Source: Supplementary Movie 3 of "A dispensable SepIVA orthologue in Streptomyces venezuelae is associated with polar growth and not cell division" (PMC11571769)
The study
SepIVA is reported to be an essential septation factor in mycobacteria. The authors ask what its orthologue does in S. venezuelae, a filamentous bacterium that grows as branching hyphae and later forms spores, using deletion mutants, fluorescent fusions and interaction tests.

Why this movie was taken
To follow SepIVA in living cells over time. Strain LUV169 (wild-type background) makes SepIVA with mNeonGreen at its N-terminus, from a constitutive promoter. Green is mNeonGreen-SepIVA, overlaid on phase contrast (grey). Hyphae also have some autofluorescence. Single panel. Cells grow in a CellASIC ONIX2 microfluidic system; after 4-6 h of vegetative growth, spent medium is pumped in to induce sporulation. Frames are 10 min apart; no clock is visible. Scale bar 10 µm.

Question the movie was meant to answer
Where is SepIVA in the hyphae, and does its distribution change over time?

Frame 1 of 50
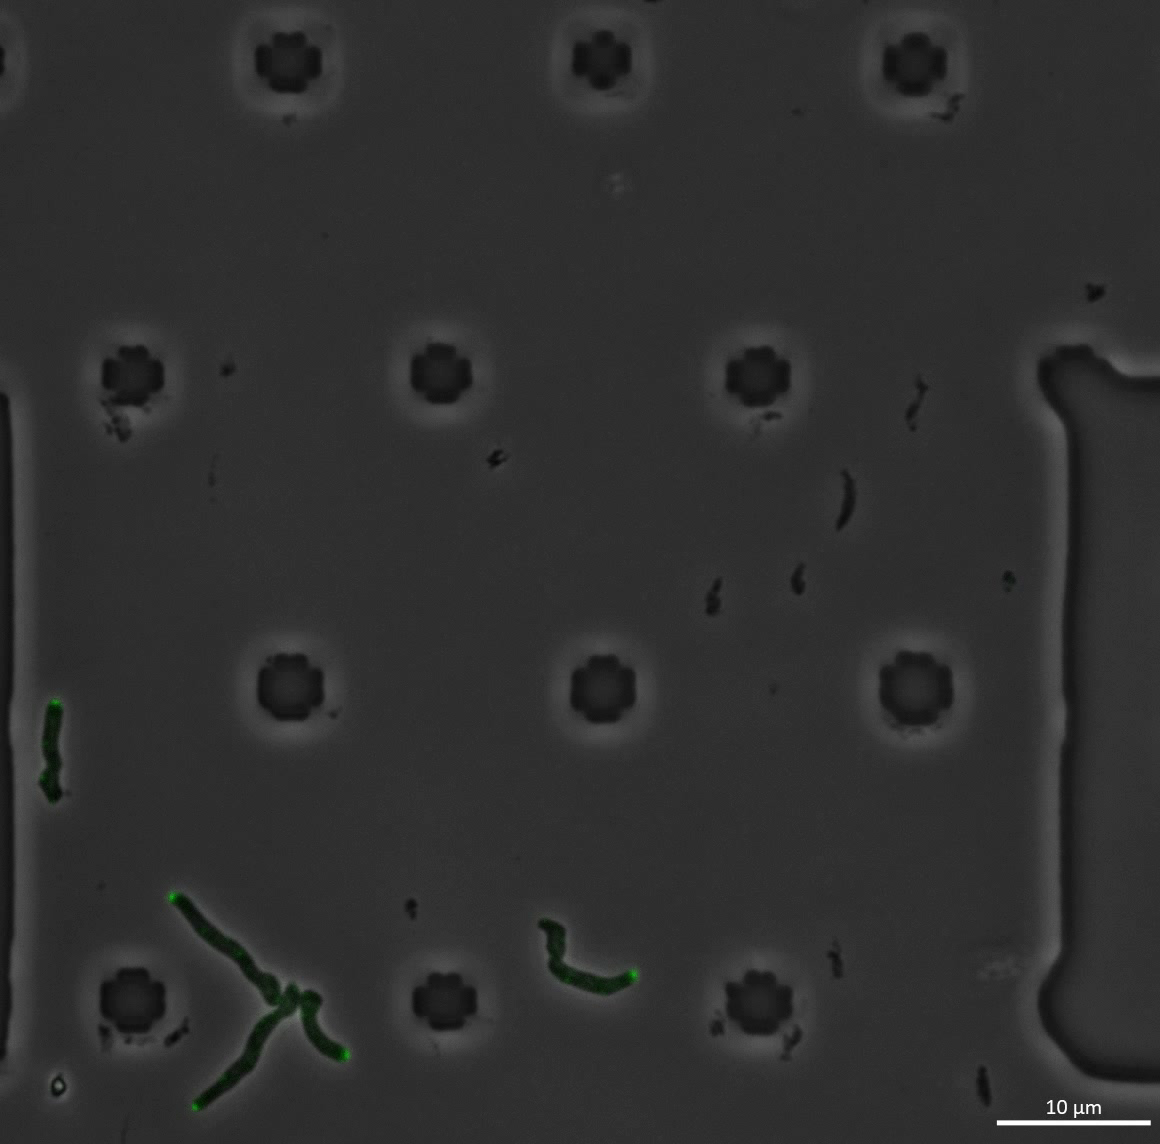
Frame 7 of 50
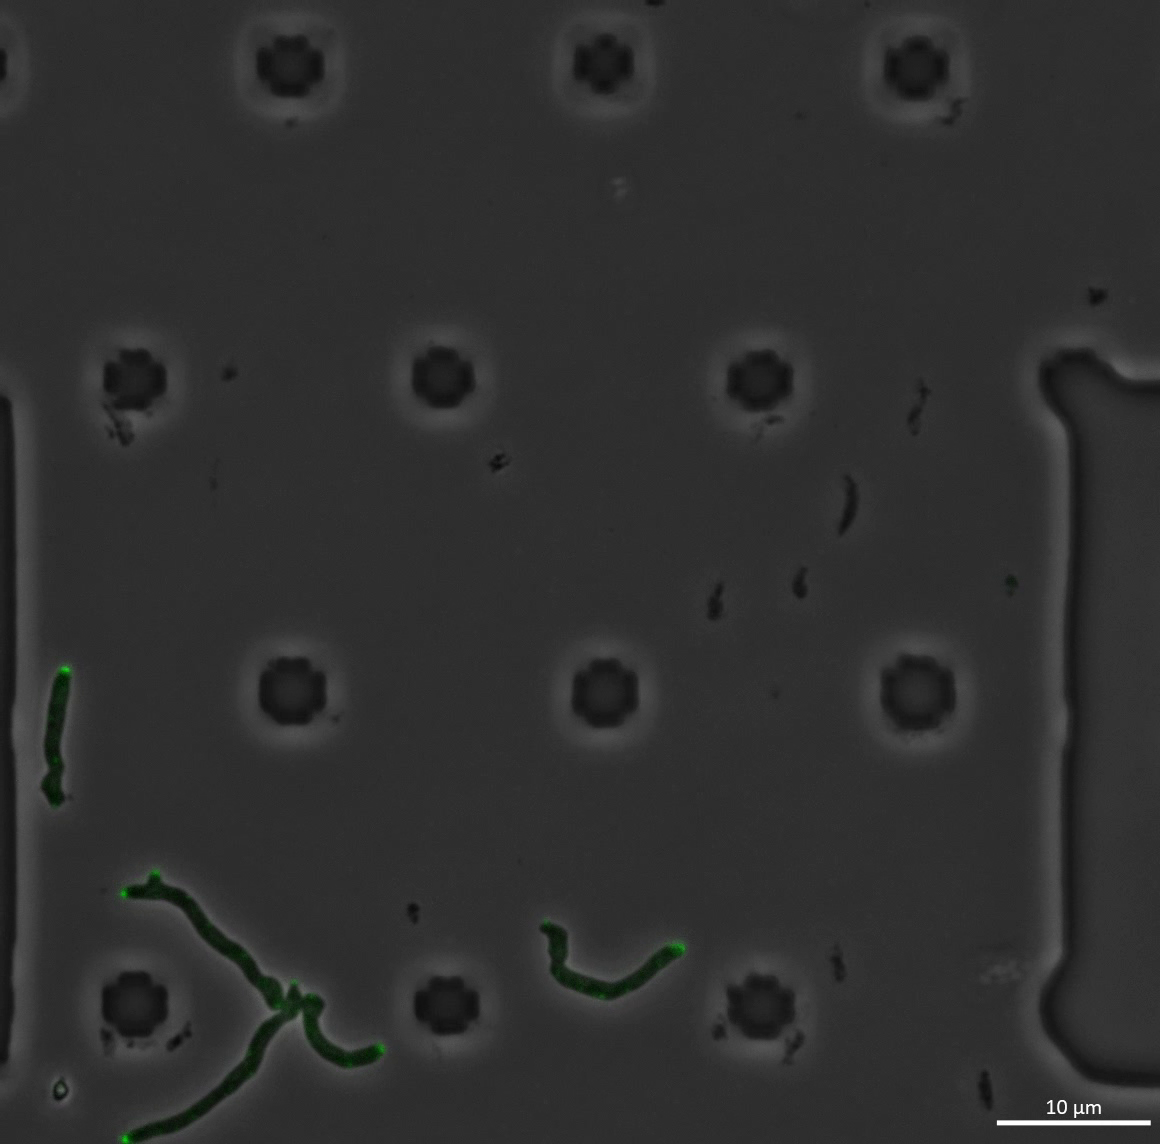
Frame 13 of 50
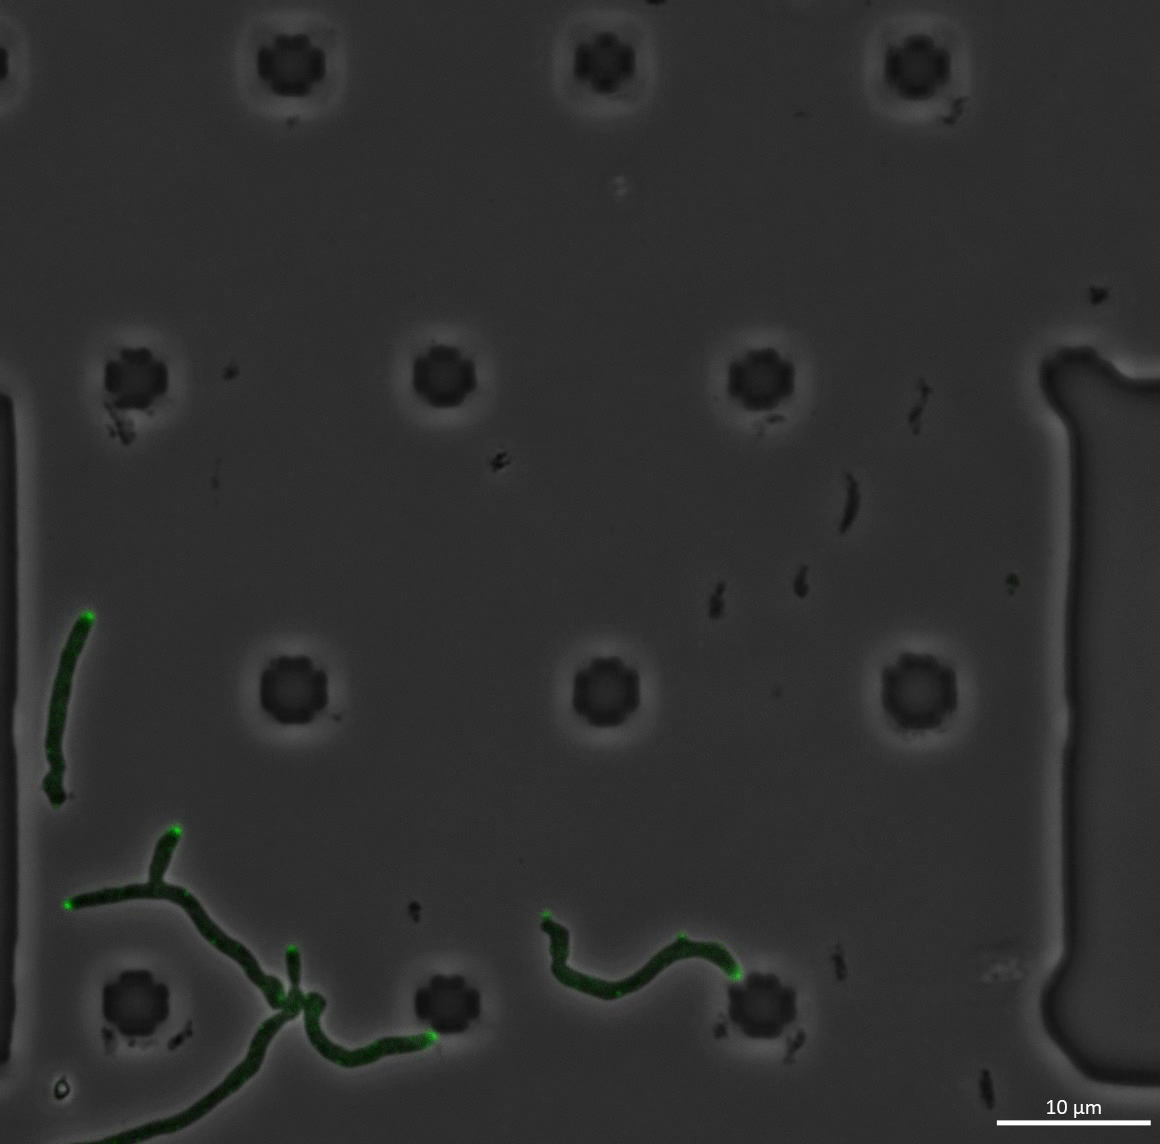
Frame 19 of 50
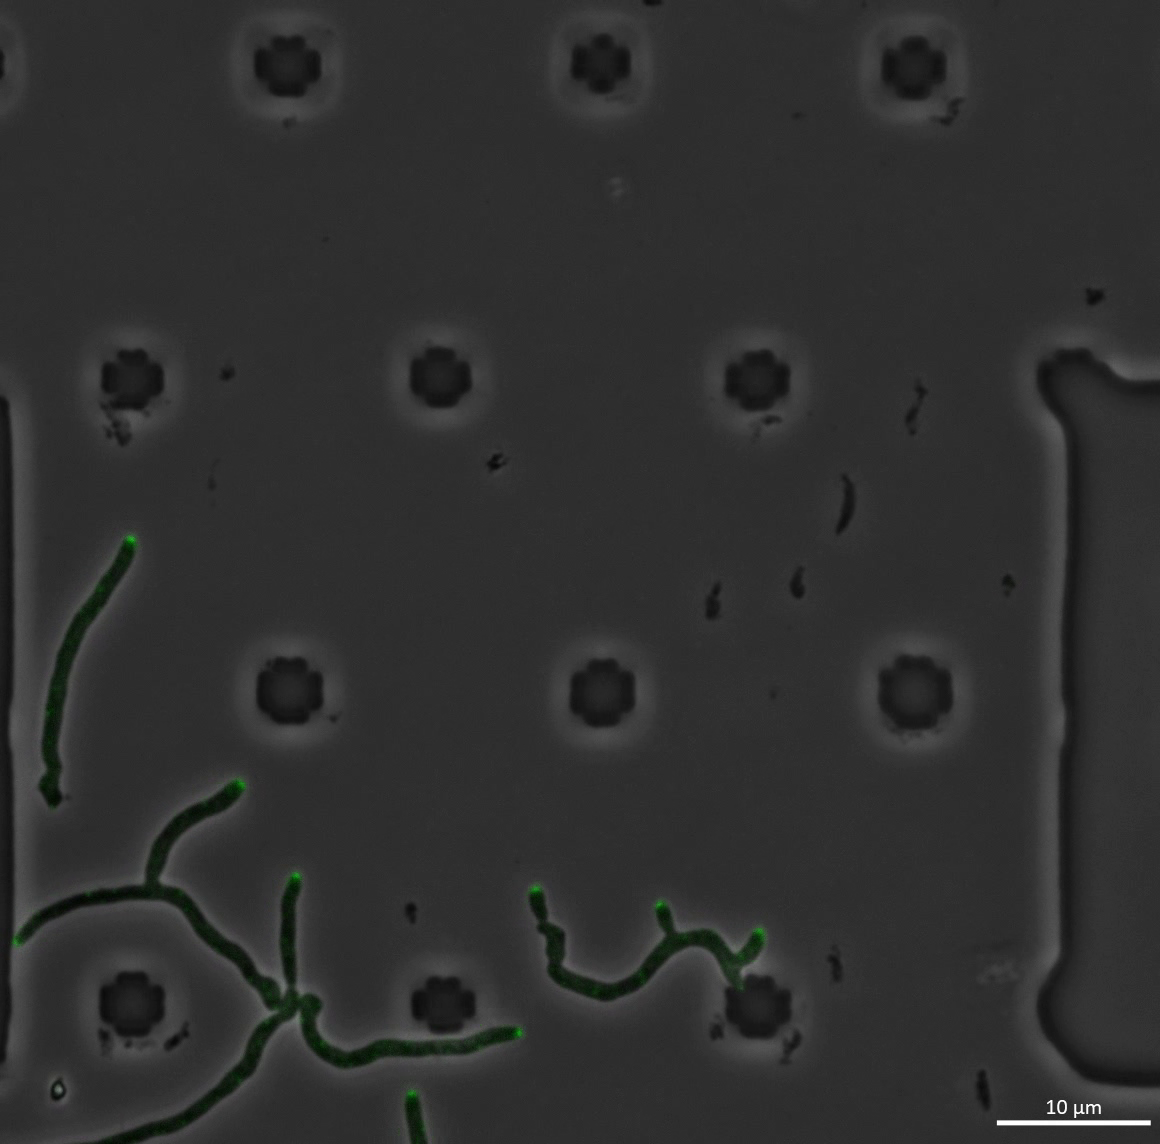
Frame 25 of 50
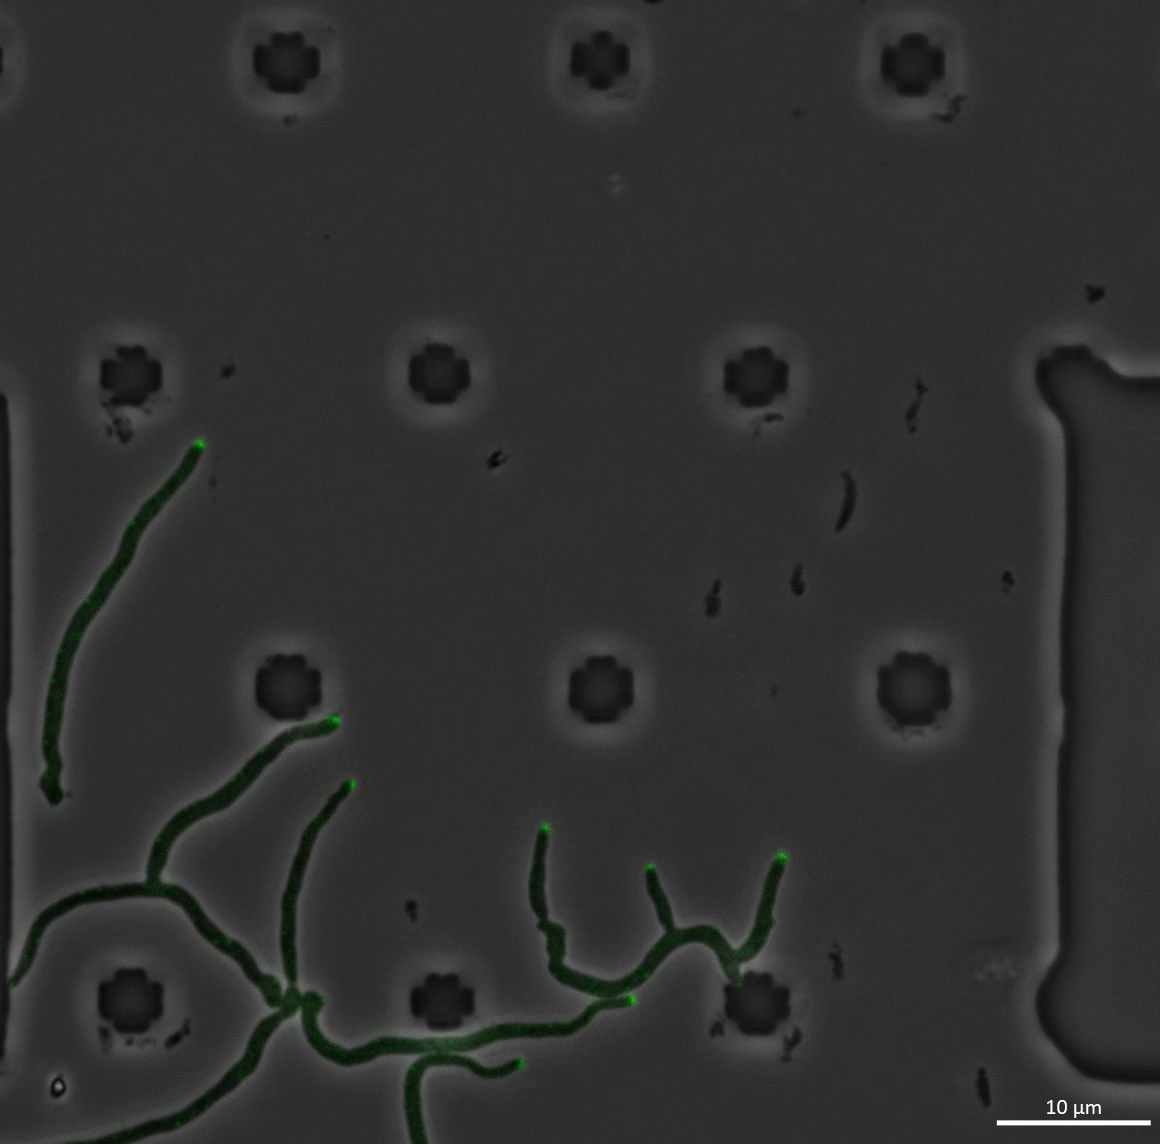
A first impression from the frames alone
A protein described as a septation factor sits at growing poles, with no visible septal bands. Seen: nearly every extending tip carries a compact mNeonGreen-SepIVA focus throughout, and no band crosses a hypha, even in the uncrowded early germ tubes. The background describes SepIVA as a septation factor in mycobacteria. Inference: in Streptomyces it may belong mainly to the DivIVA-type polar growth machinery. Constitutive expression of the fusion, autofluorescence and the missing sporulation phase limit this.

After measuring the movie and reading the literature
SepIVA marks growing tips, as paper states
In one movie of this filamentous bacterium, 35 of 36 growing tips carried a bright dot of the protein SepIVA and no clear cross-band was seen, which is what the paper itself concludes.

Streptomyces hyphae grow only at their tips, where the scaffold DivIVA gathers, and form few cross-walls until sporulation. SepIVA is a division protein in mycobacteria, so where it sits here is a fair question.

What could not be tested comes first. The clip ends in vegetative growth, so it says nothing about sporulation septa, although both FtsZ movies reach that stage. No other SepIVA movie exists, and DivIVA dependence and native expression cannot be tested from these files. An automatic band count failed to tell SepIVA from vegetative FtsZ, so the no-band claim rests on inspected crops.

The tip observation holds. In three frames, 35 of 36 growing tips carried a focus above 2.5 times the shaft, against 2 of 13 non-growing ends. These are observations from one field, some ends recur, and the listing was not blind. Counting every automated end gives only 59% with foci, because old ends and spurs are included; in the FtsZ movies the figures are 5% and 1%. So 'all free tips' is too broad, and 'nearly every extending tip' is right. Four branch sites that had a focus lost it on stopping; the one followed image by image fell from 105 to 6 and later rose to 24.

The absence of bands is weaker but reasonable. None of 31 crops of the brightest shaft foci is a clear transverse bar, one is undecided, and about 5 of 9 FtsZ crops show a bar. FtsZ rings are plain at the same image index. A faint or brief septal pool remains possible, as mycobacterial SepIVA reaches the septum only briefly.

Membership of the DivIVA growth machinery is supported by the paper's data more than by this movie: co-localisation with DivIVA-mCherry, two-hybrid interaction and unaffected FtsZ ladders in the mutant. Lateral foci before branches and a splitting tip focus resemble DivIVA. Autofluorescence gives small apical peaks in the control, but the fusion signal is about threefold higher. Strong constitutive expression beside the native gene remains a limit. Recruitment by DivIVA is inference.

None of the submitted finding is new. It is the title and abstract of the source paper, which cites this movie for tip foci, branch-site foci and absence from division sites. What I did not find there is the loss of the focus at stopped tips, a small extension of 'growing hyphae'. The finding is sound and already published, so interest is low.

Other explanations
1. Tip autofluorescence. For: the empty-vector control has small apical peaks (Fig 3C). Against: integrated apical signal is about threefold higher with the fusion (Fig S5A); FtsZ-YPet tips are dark (different fluorophore and scaling, so a weak control). About 2% as main cause.
2. Overexpression or tag drives the polar focus. For: strong kasOp* promoter beside the native gene. Against: foci are largely absent from non-growing ends (2 of 13), and SepIVA binds DivIVA in the two-hybrid test. Neither excludes it. About 8%.
3. Weak or brief septal SepIVA is missed. For: mycobacterial SepIVA is at the septum only briefly; diffuse shaft signal; one undecided smear; the automatic band count failed to discriminate. Against: FtsZ bars are plain at the same stage; deletion leaves division unchanged (Fig 2). About 15%; compatible with the main reading.

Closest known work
PMC11571769 (source, opened): nearest; same finding from the same movie. Nothing is left as new in the submitted finding; only the counted loss of the focus at stopped tips was not found there.
PMC3297577 (opened in passages): DivIVA tip-focus splitting seeds branches in S. coelicolor; similar dynamics, different protein.
PMC7654743 (opened in passages): viable M. smegmatis sepIVA null with longer cells and more, irregular septa; reviews septal and sub-polar SepIVA. Differs: a septation role.
PMC13712929 (opened in passages): mycobacterial SepIVA helps activate the divisome, sits at septum and sub-polar regions; cites the source for no division role in S. venezuelae.

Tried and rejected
Automatic band-shape count: did not separate SepIVA dots from sparse vegetative FtsZ rings, so it supports nothing; crops used instead. Automated ends gave only 59% with foci; hand-listing growing and still ends explained most of the shortfall. Clipping rejected. Duplicate frames found, so tracking used distinct images. A guessed paper id opened an unrelated paper and was not used.

